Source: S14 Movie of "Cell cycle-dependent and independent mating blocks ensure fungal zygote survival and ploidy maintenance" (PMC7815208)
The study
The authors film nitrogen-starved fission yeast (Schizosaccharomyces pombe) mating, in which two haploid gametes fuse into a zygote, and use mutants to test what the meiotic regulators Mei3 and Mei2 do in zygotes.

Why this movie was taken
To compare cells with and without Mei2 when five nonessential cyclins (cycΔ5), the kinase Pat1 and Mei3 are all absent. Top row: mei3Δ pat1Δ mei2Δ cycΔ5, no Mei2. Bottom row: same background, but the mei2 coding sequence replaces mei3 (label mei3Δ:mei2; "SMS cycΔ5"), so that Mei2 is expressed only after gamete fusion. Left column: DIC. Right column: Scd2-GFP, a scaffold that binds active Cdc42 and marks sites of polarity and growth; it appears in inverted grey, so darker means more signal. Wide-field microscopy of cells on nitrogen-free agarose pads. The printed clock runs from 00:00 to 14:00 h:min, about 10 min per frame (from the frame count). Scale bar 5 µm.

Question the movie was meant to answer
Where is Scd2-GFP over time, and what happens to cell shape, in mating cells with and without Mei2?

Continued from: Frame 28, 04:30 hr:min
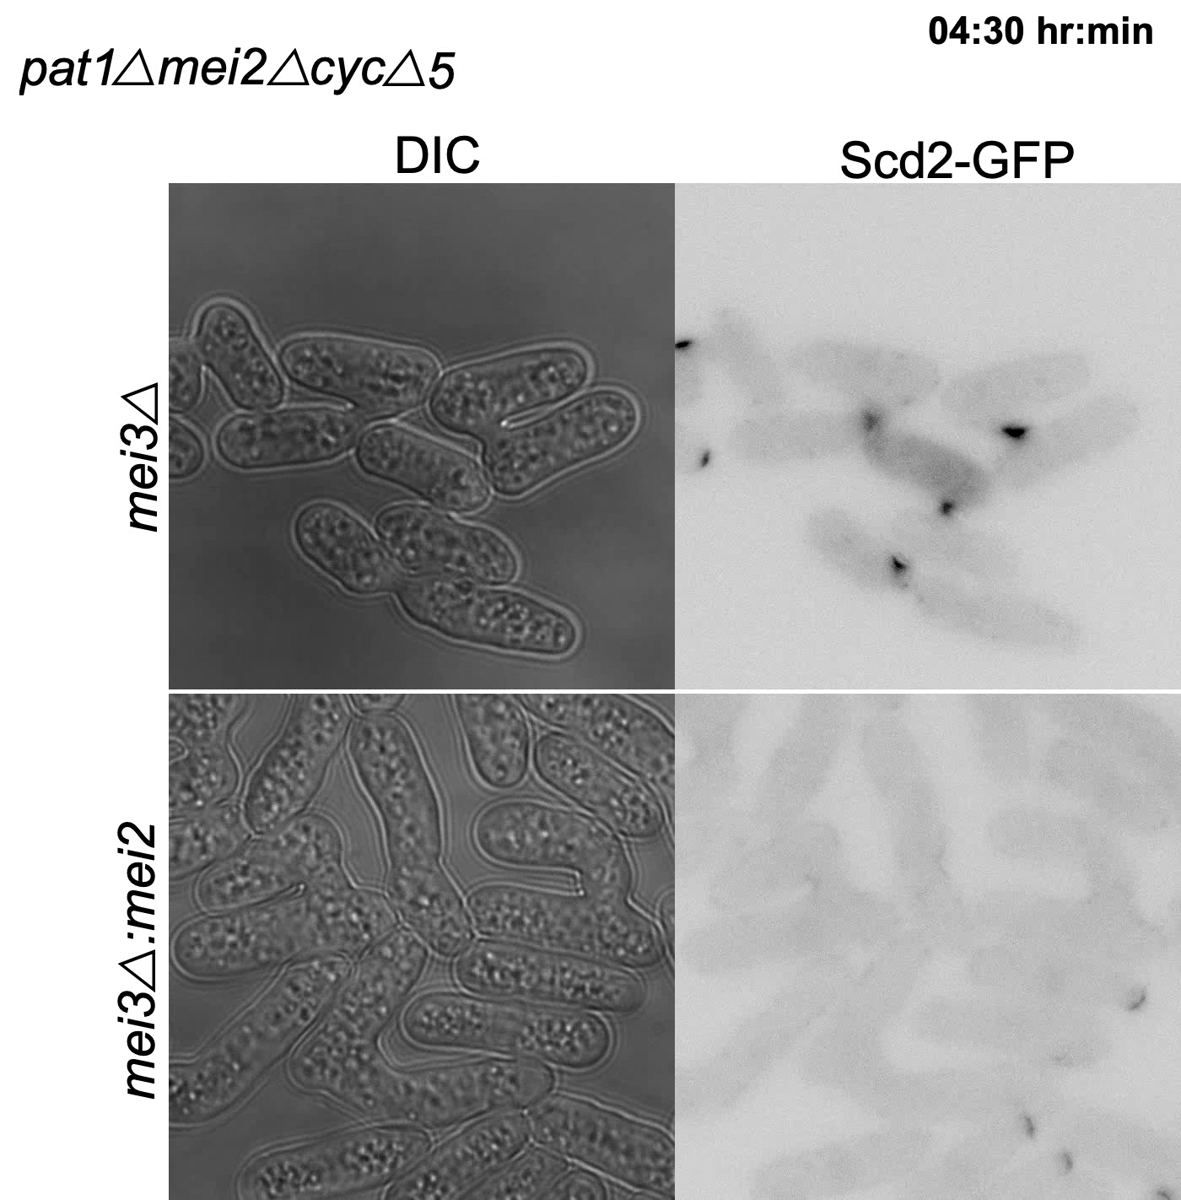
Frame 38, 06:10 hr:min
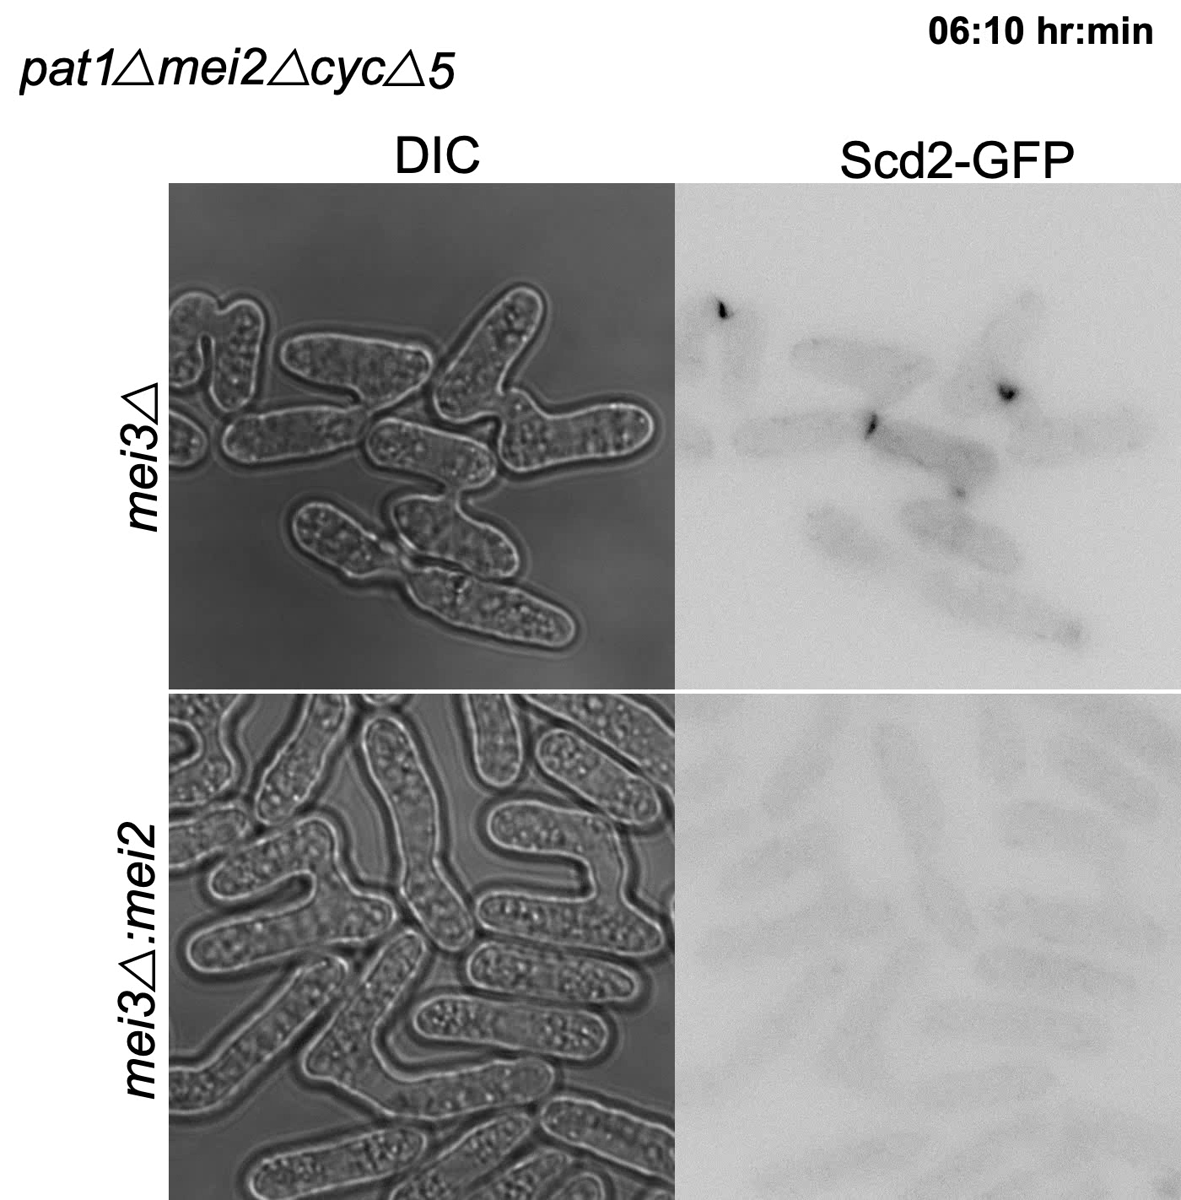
Without Mei2, zygotes form but stay polarized. The firmest fusion is in the last-formed pair: the lower partner's cytoplasmic signal stays below half the donor's until 05:40, reaches about 0.7 of it at 05:50 and nearly 0.9 by 06:10, as the contact focus shrinks to a trace and the neck opens. Mating fusion and loss of its focus therefore need no Mei2.

The upper-left pair has probably fused too. Its outlines are continuous, and between 04:40 and 05:20 its Scd2 turns from the junction to lie along the side facing the donor cell, as if this zygote were starting a second mating. The right-hand pair's focus stays on the open edge of the neck and moves about 3 µm outward as the neck grows and the partners splay. The field-edge zygote keeps a focus on its outer bend. Beside the end-to-end pair's neck, the spot becomes diffuse at 04:50, and refractile material builds at that site from about 05:20, probably an outgrowth leaving the focal plane; a faint patch appears at its far tip by 05:50.

In the Mei2-replacement strain, zygotes stay quiet, the elbow-shaped one for over four hours, while unmated crescents come and go until 06:00; the plane at 06:10 hides them.

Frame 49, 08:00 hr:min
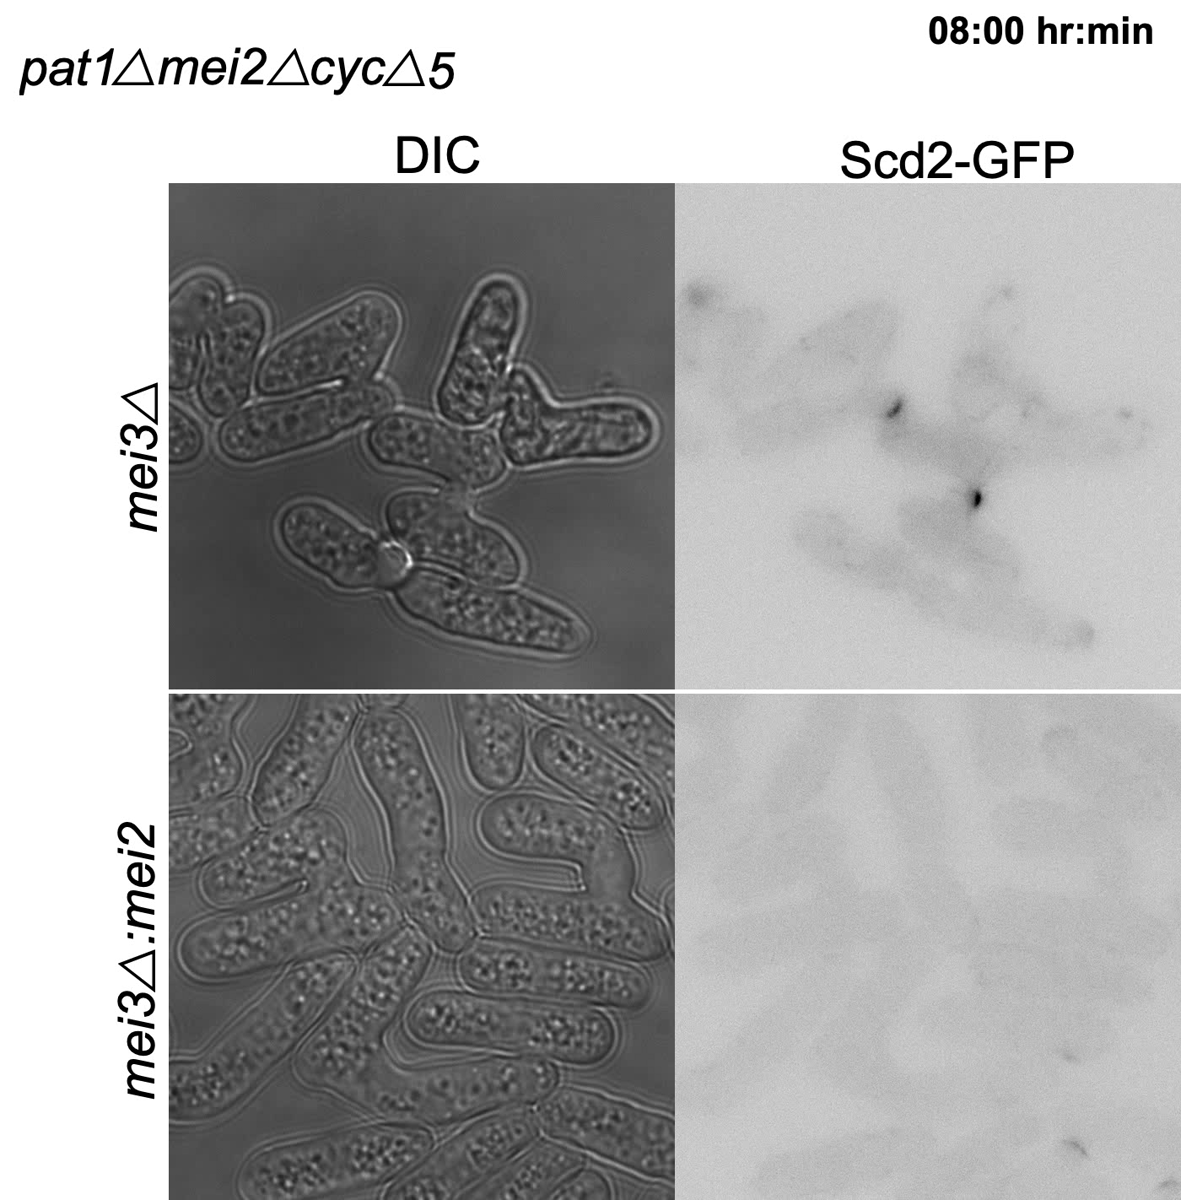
Without Mei2, the zygotes keep repolarizing, and some die. In the cytoplasm-sharing zygote, signal runs evenly through the neck at 06:30, a patch returns beside the neck by 06:40, and by 08:00 it is a compact, strong focus on the outer side. Active Cdc42 has probably reassembled there, as if mating had not been shut off. The upper-left zygote, by contrast, turns its persistent Scd2 patch to the outer side of its neck, and from about 07:30 a bulge grows there against the cytoplasm-sharing zygote, with the patch at its tip: probably a new mating projection. The field-edge zygote raises a lobe under its own patch. The end-to-end pair's far-tip patch recurs while that tip tapers, and a round, highly refractile knob now stands over its neck.

The right-hand pair loses its strong neck focus between 07:20 and 07:40, and from 07:50 both halves shrink and wrinkle together. Lysis is likely, and the joint collapse supports earlier fusion; wall breakdown at a persistent fusion site could be the cause.

In the Mei2-replacement strain, zygotes still show no clear patch, while patches reappear on apparently unmated cells. That keeps the control and favours Mei2 blocking zygotic repolarization.

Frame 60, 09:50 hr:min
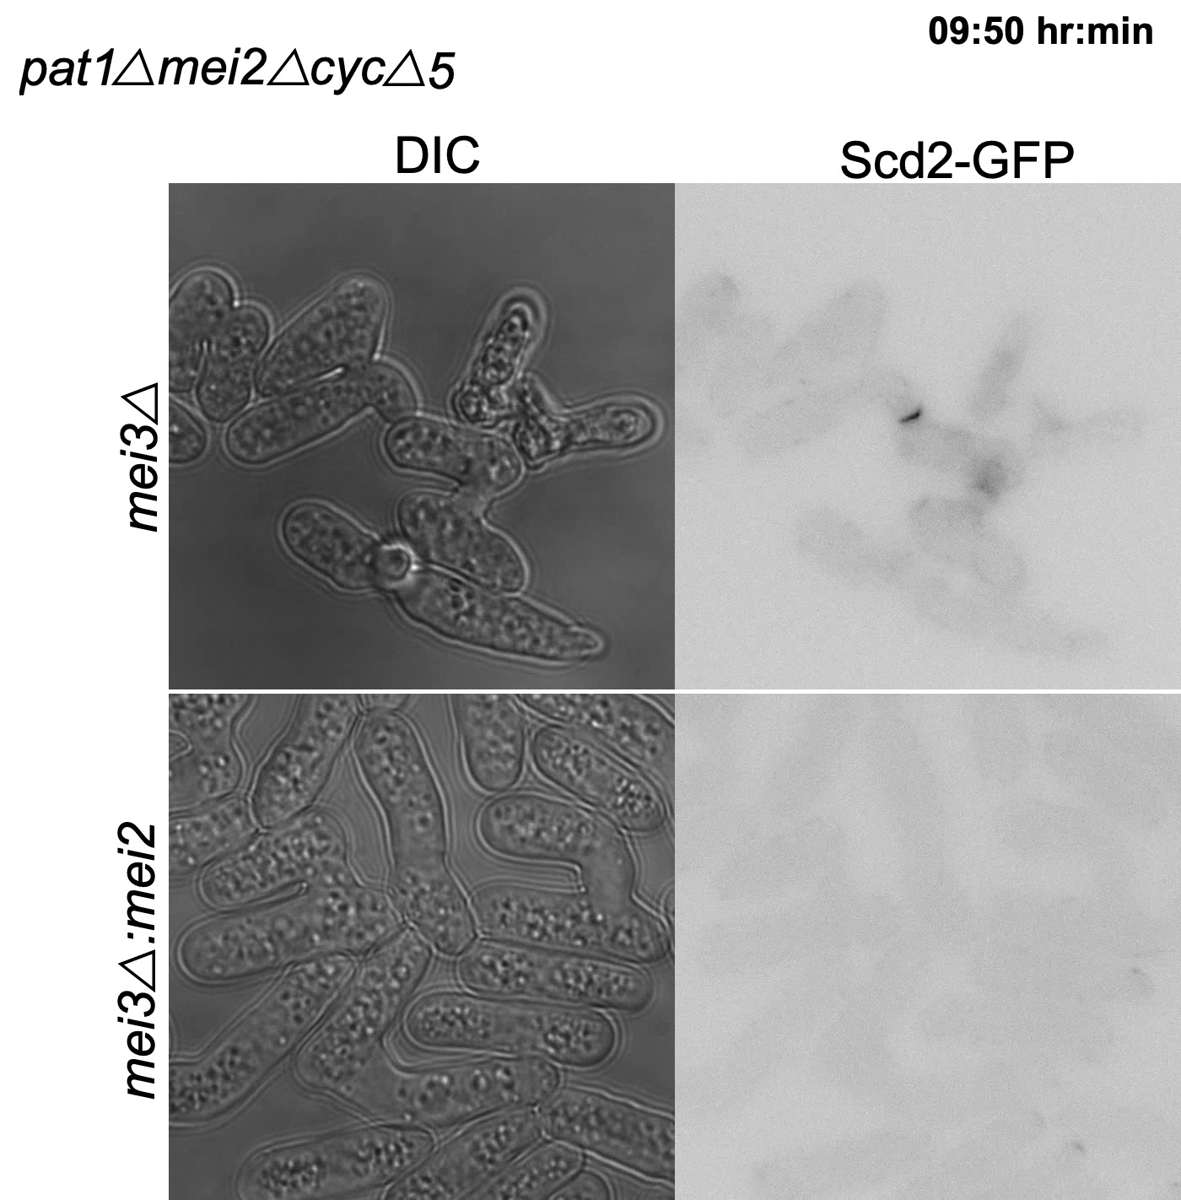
Without Mei2, zygotic polarity remains active and now clearly drives growth. The upper-left zygote extends its bulge into a short curved tube pressed against the end of the cytoplasm-sharing zygote, with a band of Scd2 at the tube's tip; the tip has moved about 1 µm from its parent's cleft since 08:00. A growing projection with polarity at its tip fits a renewed mating attempt between two zygotes, although the abutting cell may contribute to the band, and a boundary still separates them.

In the cytoplasm-sharing zygote, the Scd2 focus beside the neck weakens and spreads by 08:40, sharpens again by 09:30, then becomes a broad patch at 09:50. The adjoining cell side has bulged and the neck is thicker, so this unstable zone is probably directing wall growth there. The end-to-end pair's far tip tapers further while its patch stays faint and intermittent, and the refractile knob remains over its neck. The wrinkled pair shrinks further inside its walls, confirming death, probably by lysis.

With Mei2, zygotes keep their shape and form no clear patch; small transient patches still appear on apparently unmated neighbours. This strengthens the case that Mei2 blocks zygotic repolarization and growth independently of Mei3, Pat1 and the five cyclins.

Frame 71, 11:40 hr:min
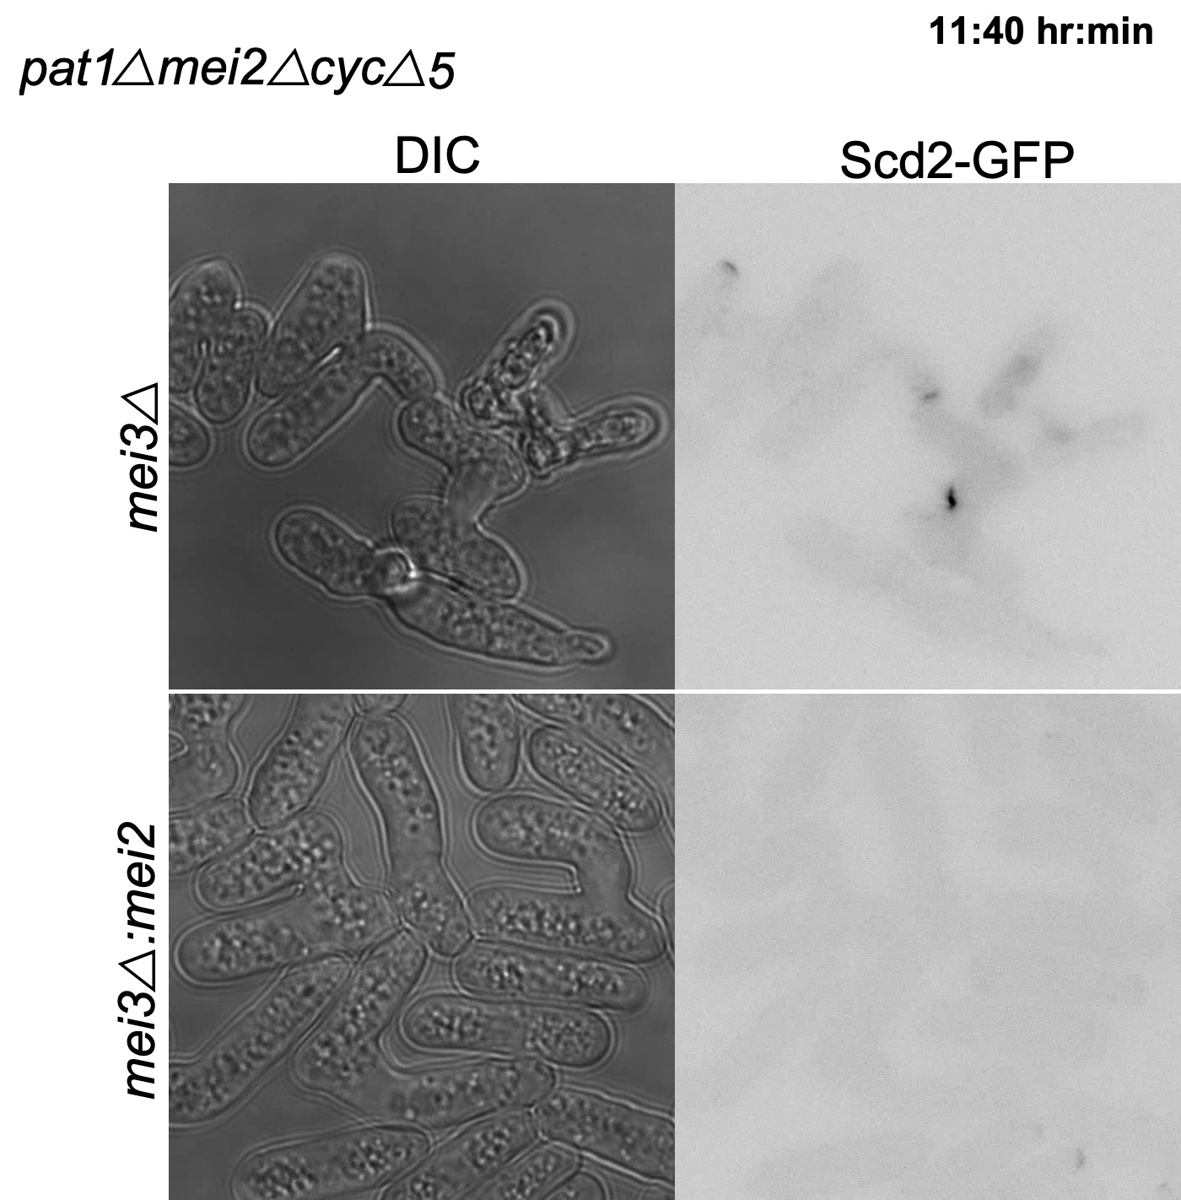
Without Mei2, the cytoplasm-sharing zygote keeps polarizing and moves its main growth zone. The broad Scd2 patch on the outer side of the neck gives way to one on the opposite, concave side, already compact and strong at 10:50 and still there from 11:20, where the neck is filling out. This wandering Cdc42 zone probably thickens the neck by directing wall growth to successive sites.

The upper-left zygote's curved projection keeps lengthening, with Scd2 at its tip where it meets that zygote. Its band and the neck focus appear strong in different focal planes, and both are bright at 10:50, so their alternation need not mean competition; they probably belong to different zygotes. A boundary still crosses the tip, so the two have not visibly fused. The field-edge zygote also keeps a patch at the top of its lobe. The end-to-end pair's far tip now ends in a narrow knob, though its polarity signal is barely detectable.

With Mei2, zygotes remain unpolarized and unchanged in shape, while small patches still appear on apparently unmated cells, so the contrast holds.

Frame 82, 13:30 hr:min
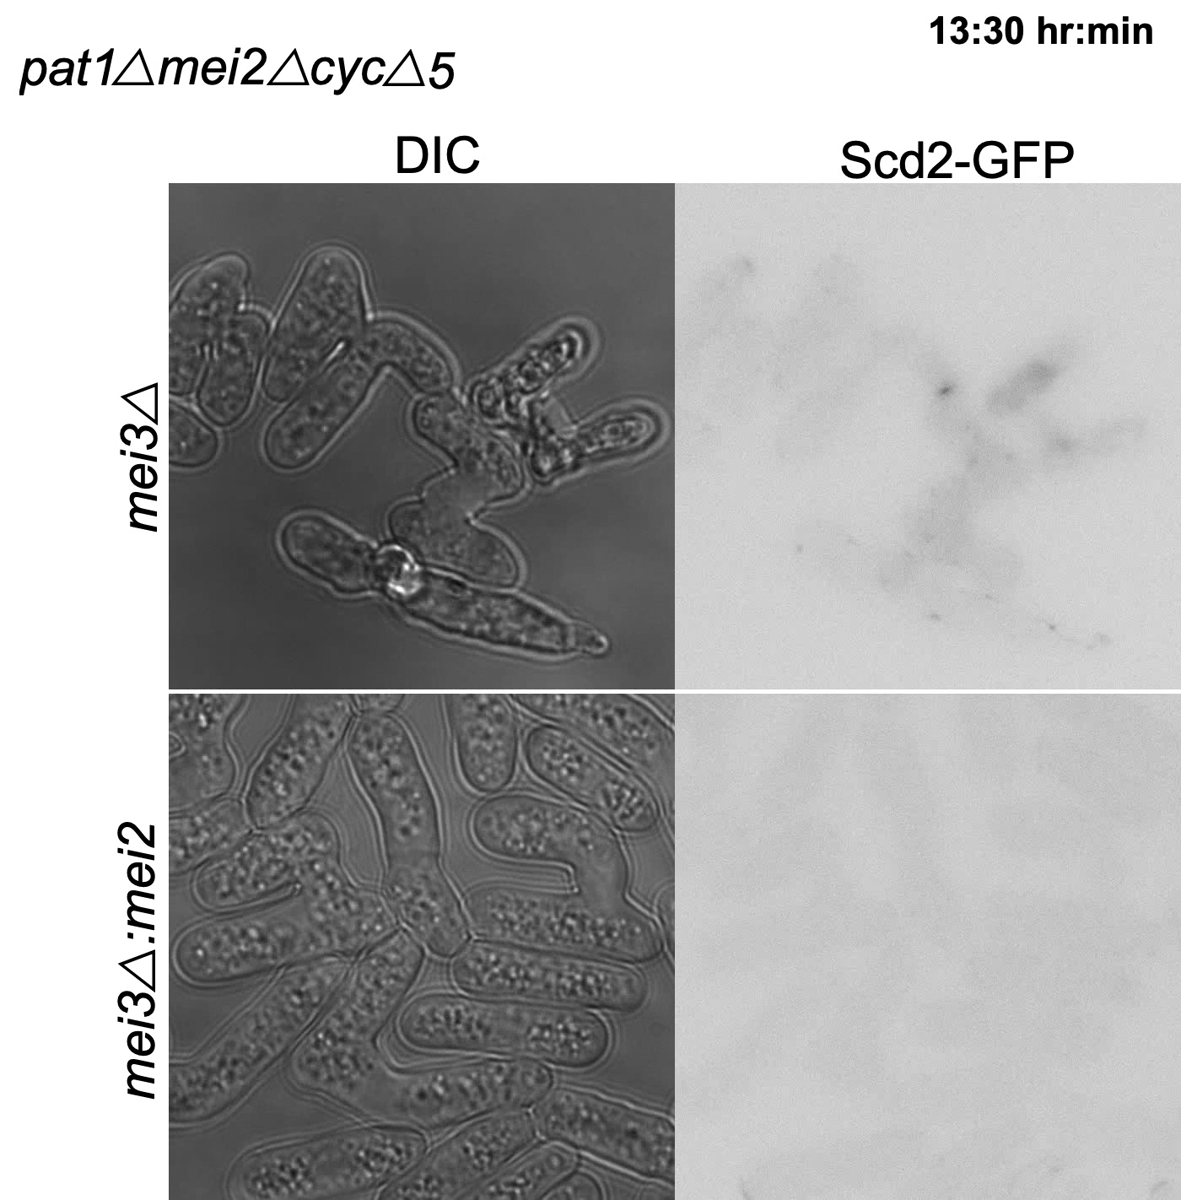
Without Mei2, the cytoplasm-sharing zygote still polarizes, but its Cdc42 zone is unstable. The strong concave-side neck focus disappears from view at 12:00 with a change of focal plane, returns at 12:30, falls to less than half by 12:50, recovers at 13:00 and is absent at 13:30, when the plane is again similar. Meanwhile the zone has crept about 1.5 µm along the neck's concave side since 11:40, and that side has filled into a broad lobe, so even intermittent polarity is probably directing wall growth. The upper-left zygote keeps a smaller patch at the tip of its curved projection; it changes little when the neck focus dips and recovers, so the two do not clearly compete.

The end-to-end pair now looks unhealthy: its body and terminal knob look narrower, the round structure over its neck becomes brightly refractile from 12:50, and Scd2 is scattered in tiny puncta by 13:30. Loss of turgor is probable; lysis is not yet shown.

With Mei2, zygotes remain unpolarized and unchanged in shape. Only marginal traces remain on other cells, so this late control is weak; the earlier contrast carries the argument.

